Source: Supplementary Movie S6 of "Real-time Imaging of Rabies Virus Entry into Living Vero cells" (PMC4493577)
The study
The authors label a live attenuated rabies vaccine strain, SRV9, with a fluorescent dye and follow single virus particles on and in living Vero cells by time-lapse confocal microscopy, with and without drugs that disturb parts of the cell.

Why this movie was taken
It is the untreated condition (no drug) in a comparison with cells given nocodazole, which depolymerises microtubules; the nocodazole cells are in a separate movie. Red is Cy5 attached to the virus. Green is DiO, a lipophilic dye that stains the cell membrane and also, nonspecifically, vesicles inside the cell. Yellow is where red and green overlap. Microtubules are not labelled. Single panel, 50 frames, 13.4 s per frame (about 11 min in all), at 37 °C. Imaging was done about 30 min after infection; no clock or scale bar is visible in the frames supplied. Movement is seen only as a two-dimensional projection, so motion in depth is not measured.

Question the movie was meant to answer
How, if at all, do individual virus particles move in an untreated cell, and do particles differ from one another?

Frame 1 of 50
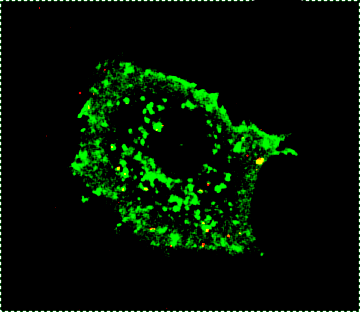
Rabies virus particles are spread across this single Vero cell, from its margin to the vesicles around its nucleus, so about 30 minutes after infection they probably occupy different stages of entry. In other work, rabies virus binds surface receptors through its glycoprotein and enters largely by clathrin-mediated endocytosis; acidifying endosomes then trigger fusion, releasing the viral core. Endosomes commonly travel along microtubules, inward by dynein and outward by kinesins, with actin acting more near the cortex. This untreated cell keeps its microtubules, so it gives the baseline against which nocodazole is judged: which particles move, how far, and whether all behave alike.

Now the nucleus appears as a large DiO-free area ringed by stained vesicles, while the plasma membrane outlines a spread cell with a pointed protrusion. Some Cy5 particles sit near the lower margin, several overlap or abut DiO vesicles deeper in the cytoplasm, and two touch a vesicle beside the nucleus. A larger Cy5 patch at the base of the protrusion may be clustered virions or a loaded compartment. A few spots lie outside the cell, perhaps virus stuck to the substrate. Overlap with DiO suggests membrane association but cannot separate endocytosed virus from virus lying above or below a vesicle, and one frame cannot reveal motion.

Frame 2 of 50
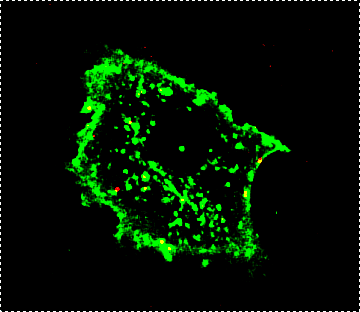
The cell differs from the previous image in almost every feature at once, more than 13.4 s of physiology would explain. Its DiO-stained footprint is about a tenth larger, its margin changes from a broad speckled band to a sharper rim, the hooked protrusion tip becomes straight, and nearly all vesicles lie elsewhere. Motors typically move endosomes at up to about a micrometre per second and could carry single vesicles several micrometres in that time, but would not redraw the whole outline together. A break or misplaced image is likelier, so no virus movement can be inferred between these two frames.

Cy5 recurs at only a few sites, most clearly the protrusion base and the upper left margin, where virus may be bound to the membrane or held in a tethered endosome. The base patch has about half its former area, but across a break this does not show virus leaving. The specks outside the cell do not recur, which weakens my substrate-bound reading; free virus or noise is likelier.

Tracking therefore starts here, with a larger particle inside the lower left margin, an elongated signal on the concave edge below the protrusion, and spots on DiO vesicles below the nucleus.

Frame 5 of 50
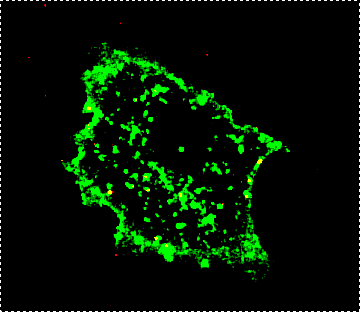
The cell is confining most of its recognisable virus particles to local domains while a few change neighbours. Over about 40 s, Cy5 at the base of the protrusion and at the left margin stays almost fixed. The larger particle near the lower left margin shifts only slightly toward the edge, and two spots below and left of the nucleus hold their positions. Another spot stays on a DiO compartment above the nucleus as that compartment changes shape, suggesting association with it, though not proving enclosure.

The clearest change is at the concave edge below the protrusion, where one elongated signal resolves into two spots. One shifts along the edge toward the protrusion, then slows. This could be surface drift, cortical actin-linked movement or a submembrane endosome on a microtubule; nothing here separates these. Inner spots that appear or vanish cannot be linked securely, so inward transport remains unproven.

The larger particles can be matched from one frame to the next, so this sampling is fast enough to follow them.

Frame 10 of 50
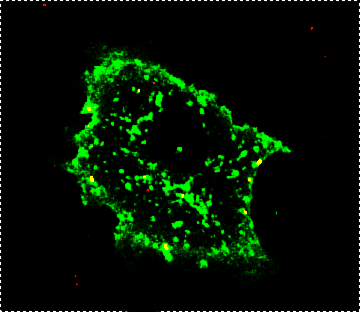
The cell now shows two behaviours at once: most traceable virus stays put while a few particles travel. The larger particle near the lower left margin first wavers inward, runs outward to the edge between frames 7 and 9, then nearly stops. Kinesin-driven endosome transport could produce this start-and-stop run, but so could cortical actin or drift on the membrane. It loses its DiO overlap before moving and regains it at the margin, so overlap is a poor guide to whether virus is enclosed.

On the concave edge, the lower spot moves stepwise away from the protrusion while its neighbour holds, which argues against whole-cell drift. Two spots at the lower margin become one elongated signal and then a single spot, through clustering, endosome fusion or simple overlap. Virus at the protrusion base, at the upper left margin and on the reshaping DiO cluster below the nucleus barely moves. The clear travellers follow or approach the periphery; none makes a secure run toward the nucleus.

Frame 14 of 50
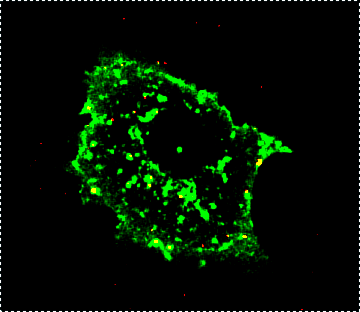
The cell now moves both traceable virus spots on its concave edge away from the protrusion. They shift most between frames 11 and 12, then the lower one slows near the bottom corner and the upper one slips slightly back. The patch at the protrusion base stays fixed, so the whole cell is not drifting. The shared timing hints at a common local carrier, such as cortical or membrane flow, though separate endosomes on aligned microtubules would also fit.

At the lower margin, the single spot separates into two: one stays while the other moves stepwise along the edge. This makes my earlier suggestion of endosome fusion unlikely; overlap or transient contact fits better. Farther toward the lower-right corner, two new Cy5 spots come up at frames 11 and 12 without a visible approach, then hold their places through frame 14. They could be virus newly bound there, or virus brought into focus.

Below and left of the nucleus, two particles close in slowly around DiO-stained vesicles, then hold as a pair, as expected for confined or tethered endosomes. Virus on the reshaping DiO cluster barely moves, and no particle makes a convincing long run inward.

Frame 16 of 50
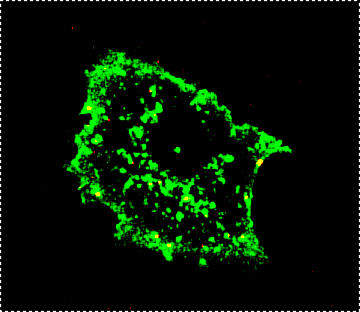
The cell now breaks up the pair of virus particles below and left of the nucleus. After a small shift, one moves sideways to the DiO-stained vesicles lining the nucleus while its partner barely moves, so my tethered-pair reading was only temporary. The larger particle near the lower left margin also reverses: it stays still, then steps inward. A run outward, a pause and a step back would fit an endosome pulled by both kinesin and dynein, but the step is short, and membrane or cortical movement could also cause it.

Virus on the reshaping DiO compartments above and below the nucleus shifts only a little and stays associated with them, as expected if it rides along with the membrane.

On the concave edge, the upper particle creeps on away from the protrusion while the lower one wavers, which weakens the idea of a common carrier. The protrusion-base patch remains anchored.

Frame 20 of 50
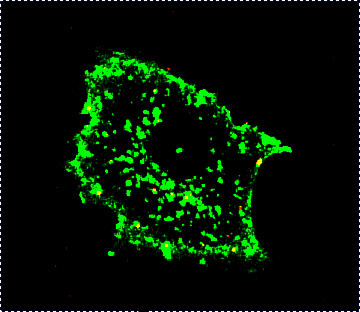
The cell is now moving several virus particles independently. The upper particle on the concave edge leaves the membrane in a single step between frames 16 and 17, landing beside a DiO vesicle. It lingers there, then swings back toward the edge and away from the protrusion. Meanwhile, the lower one rounds the corner onto the lower margin while a spot just inside it stays put, so the common-carrier idea now looks unlikely. The inward jump and partial return would fit an endosome switching between dynein and kinesin, though a particle on the cell's upper or lower surface could trace the same path in projection.

One lower-margin particle moves away from its stationary neighbour, fastest between frames 17 and 18, then stalls. Below the nucleus, the former pair shifts in the same direction; one stops after frame 19 while the other goes on, skirting the nucleus rather than closing in on it.

Virus at the protrusion base, upper left margin and DiO cluster below the nucleus stays confined, so mobile and tethered particles coexist.

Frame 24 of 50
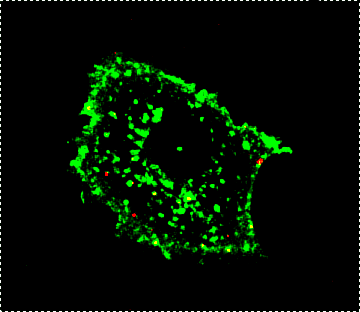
The cell now draws its larger lower-left virus particle off the margin and into the outer cytoplasm, the clearest sustained inward movement so far. It steps inward through frame 22, then turns and runs roughly parallel to the margin, so it does not head straight for the nucleus. Its earlier outward run makes an endosome switching between kinesin and dynein more plausible than my short-step caution allowed, but actin or surface movement remains possible. Leaving DiO-stained membrane could mean detachment from the rim, but does not show fusion.

The concave-edge particle completes its return to the membrane by frame 21, then slides on away from the protrusion, more slowly. A lower-margin particle creeps along the edge, while another near the lower-left notch wavers before stepping inward in the last interval. Below the nucleus, one former pair member approaches the virus-bearing DiO cluster while its old partner barely moves. Virus at the protrusion base and upper left margin remains confined.

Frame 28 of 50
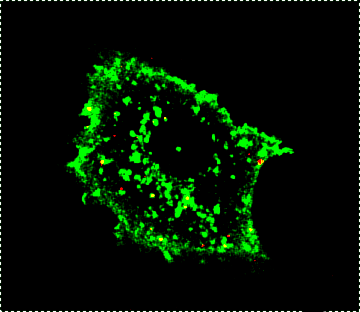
The cell reverses the inward run of its larger lower-left virus particle: it drifts back toward the left margin through frame 27, then jumps inward onto a DiO vesicle by frame 28. What I called sustained inward movement was therefore one leg of a back-and-forth path. An endosome alternating between dynein and kinesin would produce this, though surface movement in projection could too.

The particle near the lower-left notch probably makes a single large step between frames 24 and 25, mostly along the margin and only partly toward the nucleus, then nearly stops on a DiO vesicle. A nearby small spot disappears at the same time, so this link is not certain. A burst followed by docking or tethering would fit.

Below the nucleus, the former pair member slips along the virus-bearing DiO cluster but stays beside it, without visibly merging. A faint Cy5 spot beside the upper nucleus stays with its vesicle as that separates from neighbouring membrane. On the concave edge, the upper particle slows to a creep just above the lower-right corner. Virus at the protrusion base and upper left margin remains anchored.

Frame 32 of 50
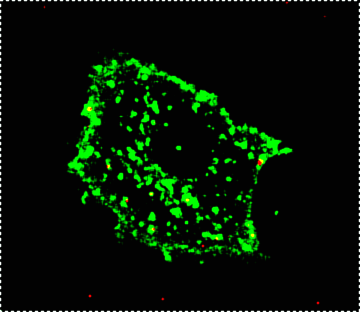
The cell now moves virus and DiO-stained vesicles together, which makes transport inside membrane compartments more plausible. The particle near the lower-left notch slips outward, then shifts along the outer cytoplasm with its vesicle, moving farthest between frames 31 and 32. My docking reading was therefore only a pause. The larger lower-left particle steps slightly inward by frame 30, then stays on its vesicle.

Below the nucleus, the former pair member leaves the virus-bearing cluster while the cluster's own particle stays, arguing against merger; its last step rests on a very faint spot. Near the lower-right corner, one particle moves inward, then away from the corner past a stationary neighbour, so local drift cannot explain it. At the lower margin, two spots become one by frame 30, through overlap or loss of the dimmer one.

Vesicles beside the upper nucleus lose detectable Cy5 at frame 32, but other faint spots dim too, so this is not evidence of fusion. The protrusion-base and upper-left-margin virus stays anchored.

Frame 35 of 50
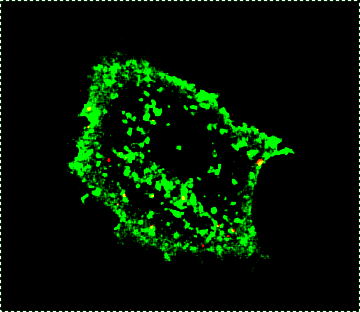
The cell now carries a virus particle off its lower-right corner and into the cytoplasm. This is the upper concave-edge particle, which had slid down the rim and crept almost to the corner. It barely moves through frame 33, steps off the rim by 34, then makes its longest step by 35, reaching a DiO-stained vesicle. The lower concave-edge particle, which rounded that corner earlier, also moves steadily inward, while two others nearby stay fixed, so neither local drift nor a focal shift explains the motion. A surface particle becoming endocytosed and captured by dynein would fit, but so would an endosome already beneath the membrane, or actin-linked movement; uptake itself is not visible.

Inside the left margin, the larger lower-left particle creeps a little alongside the margin, slips back slightly, and loses its DiO overlap, so its attachment to that vesicle is uncertain. Cy5 reappears on vesicles beside the upper nucleus from frame 33, so its absence at 32 was a gap in detection rather than a lasting loss. Virus below the nucleus moves little, and the protrusion-base and upper-left-margin particles remain anchored.

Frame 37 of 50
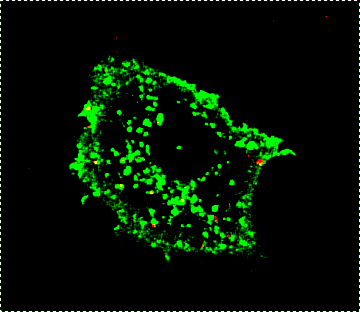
The cell is now carrying virus in opposite directions at once. The larger lower-left particle reverses again, leaving the outer cytoplasm in two similar steps and overlapping the DiO-stained left margin by frame 37. Near the lower-right corner, the particle that had left the rim probably jumps beside its inward-moving neighbour by frame 36, though a faint new spot at the margin makes that link less than certain. By frame 37 two touching spots lie closer to the nucleus, while two particles nearer the lower margin stay fixed. Endosomes sharing a dynein-driven microtubule route could produce this, as could virions meeting in one compartment; touching spots do not prove fusion.

The particle from the lower-left notch moves mostly along the outer cytoplasm, chiefly by frame 36, and ends hardly any nearer the nucleus. It keeps its DiO overlap, which supports transport with a vesicle.

Virus at the protrusion base, upper left margin and DiO cluster below the nucleus remains confined, so opposite movements again exclude whole-cell drift.

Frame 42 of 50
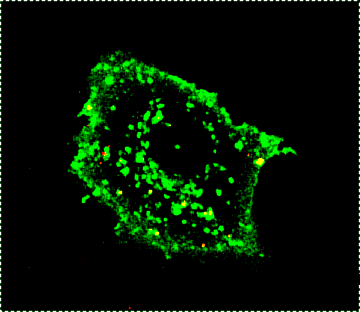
The cell now pulls apart the touching virus pair near the lower-right corner and then brings the two back together. They separate by frame 38 and part fully by 39. One then stays almost still while the other approaches in steps, and by 42 both overlap the same DiO-stained compartment. The split shows that their contact at 37 was not lasting fusion. The reunion could be endosomes meeting on shared microtubule tracks, or fusion now, but two spots still resolve.

The larger lower-left particle edges outward through frame 39, jumps off the margin by 40, then creeps inward: another reversal, as expected if opposing motors pull one endosome. The notch-derived particle drifts outward through 41, then makes a sideways step that brings it slightly nearer the nucleus again. One lower-margin particle runs sideways, then outward, while two neighbours stay fixed.

The small vesicle at the upper nuclear edge is present throughout, but detectable Cy5 is on it again only from 41; this is perinuclear position, not nuclear entry. Virus at the protrusion base stays put although its DiO overlap flickers.

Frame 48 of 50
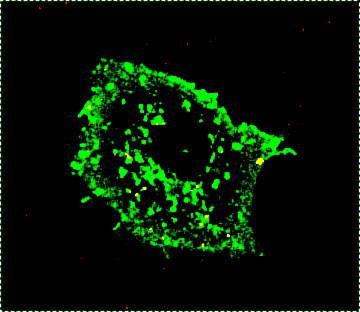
The cell now sends virus toward the nucleus and away from it through the same region. The pair near the lower-right corner comes apart again, so the reunion was not lasting fusion: one particle stays while the other probably makes two long inward steps between frames 43 and 45, then slows beside DiO vesicles under the nucleus. Meanwhile, the particle on the DiO cluster below the nucleus leaves in the other direction, fastest between 45 and 46, and ends beside the stationary one. Its long confinement was therefore a pause, not permanent anchoring. Endosomes driven by dynein and kinesin on shared microtubules would explain this best.

The larger lower-left particle steps inward, mostly between 43 and 44, then nearly stops among perinuclear vesicles, its deepest position yet. The notch-derived particle zigzags and becomes two small spots, by separation or another's arrival. Two lower-margin particles and the protrusion-base virus stay fixed. Cy5 specks outside the cell jump at frame 48, so new faint spots inside may be noise.

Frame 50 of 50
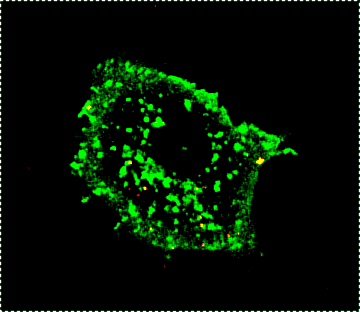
The cell is still moving selected virus particles while holding others, up to frame 49. By then the larger lower-left particle slides a short way along the perinuclear vesicles, away from its inward course. Two spots under the nucleus shift sideways the same way, and a lower-margin particle steps outward to the edge. Virus at the protrusion base, upper left margin and two lower-margin sites stays put. Near the lower-right corner, the former DiO-cluster particle now barely moves, while its previously stationary neighbour probably slips sideways; the two still resolve as separate spots, so nothing here shows fusion.

The two spots derived from the notch particle lose their DiO overlap with little displacement, so this shows neither escape from a vesicle nor fusion. Particles and vesicles alike barely move from 49 to 50; a near-repeated image is likelier than synchronized arrest.

Overall, virus in this untreated cell is heterogeneous: some confined, some switching between pauses and runs in either direction. That fits endosomes driven by opposing microtubule motors, but only the nocodazole comparison can test microtubule dependence.

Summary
About 30 minutes after infection, this Vero cell holds some rabies virus in place while shifting other particles back and forth. In other work, rabies virions travel along microtubules inside endosomes (PMC4963122), and dynein and kinesins pulling in opposite directions make endosomes oscillate (PMC4014599).

Virus stays at the protrusion base and upper left margin from frames 2 to 50, and at two lower-margin sites from about frames 11–12, when Cy5 first persists there. The lower-left particle runs outward near 1.5 min (frames 7–9), inward by 5 min (24), back to the margin by 8 min (37), and reaches perinuclear vesicles near 9.5 min (43–44). The upper concave-edge particle jumps inward at 3.5 min (16–17), returns, slides down the edge to the lower-right corner, then leaves the rim for the cytoplasm near 7.5 min (33–35). Near 10 min (43–46), particles below the nucleus move in opposite directions, one of them after long confinement.

Two corrections to the sequence: frame 1 matches frame 50 far better than frame 2, so it is probably a misplaced late image, and no motion is inferred between 1 and 2. Frame 50 nearly repeats 49.

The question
The movie answers partly. It shows clearly that particles differ: two sites hold virus almost still from frames 2 to 50 and two more from about frame 12, while other particles pause, run and reverse independently. The best evidence is the lower-left particle (7–9, 20–28, 35–44), the upper concave-edge particle (16–21, 33–35) and the opposite movements at 35–37 and 43–46. Fixed neighbours exclude whole-cell drift.

It does not identify the mechanism. Stop-and-go motion in both directions fits microtubule motors, but actin, membrane flow or surface movement remain possible. In the companion nocodazole movie, steps longer than 5 pixels were about 1% of linked steps, against 16% here, and no long-tracked particle roamed as far. That supports microtubule dependence, but it is one cell each and the scales are not stated. Links across large steps are uncertain, and neither uptake nor viral fusion is visible. The DiO footprint also shrinks by about a tenth, through retraction or a slow focal shift, so spots that merely appear may have come into focus.

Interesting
1. The protrusion-base Cy5 patch stays anchored, yet its signal grows from frames 2–11 to frames 36–50 by about 70%, while the upper-left-margin spot rises only about 20%. It could be virus accumulating at a surface cluster or stalled endocytic site, a dye aggregate, or a change of focus. The fixed position is certain and the growth fairly secure; the identity is not. Quenching extracellular Cy5, with clathrin and actin markers in a z-stack, would separate these.

2. Both concave-edge particles probably enter the cytoplasm at the lower-right corner, where two particles touch, part and touch again (37–48), and a once-confined particle later ends nearby. This region may be where endosomes meet on crossing microtubules, perhaps without fusing. I am moderately sure of the contacts but less sure of identities after frame 35. Two differently labelled virus batches, Rab5/Rab7 and labelled microtubules, imaged faster in three dimensions, would test it.

3. A small DiO body stays nearly fixed within the nuclear outline from frame 2 to 44, then shifts slightly and weakens, while cytoplasmic vesicles rearrange throughout. It could be a nuclear-envelope invagination or a vesicle above the nucleus. Its persistence is secure, and either identity is a guess. A z-stack with lamin labelling would decide. It carries no detectable virus.

